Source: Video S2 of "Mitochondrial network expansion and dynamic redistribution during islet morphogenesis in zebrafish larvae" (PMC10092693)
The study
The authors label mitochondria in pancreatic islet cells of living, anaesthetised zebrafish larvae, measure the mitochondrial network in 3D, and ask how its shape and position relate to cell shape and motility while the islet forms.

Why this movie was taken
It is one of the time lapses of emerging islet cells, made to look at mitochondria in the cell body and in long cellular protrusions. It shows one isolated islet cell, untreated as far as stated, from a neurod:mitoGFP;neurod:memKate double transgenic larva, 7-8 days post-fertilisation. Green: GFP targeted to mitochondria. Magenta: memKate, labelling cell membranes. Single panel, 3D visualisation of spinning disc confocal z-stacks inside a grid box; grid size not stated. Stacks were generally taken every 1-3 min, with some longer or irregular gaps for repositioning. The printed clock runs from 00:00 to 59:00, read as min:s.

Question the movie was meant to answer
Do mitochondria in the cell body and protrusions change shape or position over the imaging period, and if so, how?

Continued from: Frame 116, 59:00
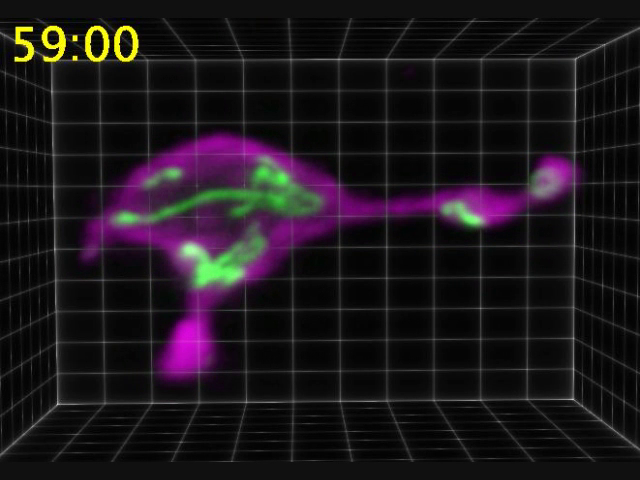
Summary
This neurod-expressing islet cell, probably newly emerging, keeps a stable overall polarity while its membrane and mitochondria reshape within minutes. Its mitochondria form a mixed network in the body, with separate outposts in the long process's swelling and tip. In other cells, microtubule motors, tethers, fusion and fission set such patterns; none is labelled here.

From 00:00 to 07:30 the small rings at the long process's base opened into interlinked tubules, while a long tubule spanned the body and persisted, unbroken, to the end. Mitochondria reached toward the long process (15:00, 53:30) and withdrew by 21:00 and 55:00. At the short process one lay in the neck at 00:00, left by 07:30, reached in again at 09:30, lingered near the entrance to 30:00 and was gone by 44:00. The swelling's mitochondrion switched between rod, ring and hook, its centre shifting by only about 7% of the process's length. The tip's went from ring to dumbbell (22:30), hook (44:00) and near-ring (59:00). The foot and small point held only dim mitoGFP specks. The arrangement at 44:00 returned almost exactly at 58:00.

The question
Yes: mitochondria change shape in both body and protrusions, while their positions change mainly locally. In the body, loops open, bundle and re-form, and the cluster near the short process becomes a Y (22:30), then a compact mass with a loop (45:00, 53:30). In the long process, mitochondria change form with little net travel, and reaches toward process entrances reverse. The movie answers clearly for changing outlines and partly for position and mechanism: it covers one cell, stacks are minutes apart, and many parts changed together (45:00, 58:00), so tilt of the cell cannot be separated from active bending, transport, fusion or fission.

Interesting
1. The long shaft lacks visible mitochondria although the swelling and tip hold some, and the foot has only a dim, persistent speck. Selective anchoring or a barrier at the neck could explain this. I am confident of the pattern, not the cause; the speck could be a small mitochondrion or an autofluorescent granule. It is not a general rule: another cell in the study (Video S1) has a small mitochondrion within its shaft, which draws close to those in the swelling. Test: image faster with labelled microtubules and perturb Miro. In mouse islets, losing microtubules slowed mitochondria, Miro2 knockdown affected only alpha cells and Miro1 knockdown only non-alpha cells (PMC12774744), so the cell type must be known.

2. Protrusions can reshape with few mitochondria: the tip extends ahead of its mitochondrion at 15:00, although one end reaches almost to the front by 22:30, and the foot changes shape with only its speck. Glycolysis or diffusing ATP may suffice; in podocytes, glycolysis rather than mitochondria supports lamellipodia (PMC4683464). Moderate confidence in the pattern, low in the energy source. Test: ATP sensors with local mitochondrial ablation or glycolysis inhibition.

3. Mitochondria in the swelling and tip change form as the membrane around them bunches and spreads (52:00, 58:00), suggesting that cytoskeletal forces bend tethered organelles. In frog melanocytes, actin and vimentin increase mitochondrial bending and microtubules pass on their jitter (PMC10008531). Low confidence here, since the return at 58:00 of the 44:00 arrangement could be tilt. Test: correlate 3D curvature of both at seconds resolution after correcting tilt, then disrupt actin or microtubules; photoactivatable matrix GFP would reveal fusion.

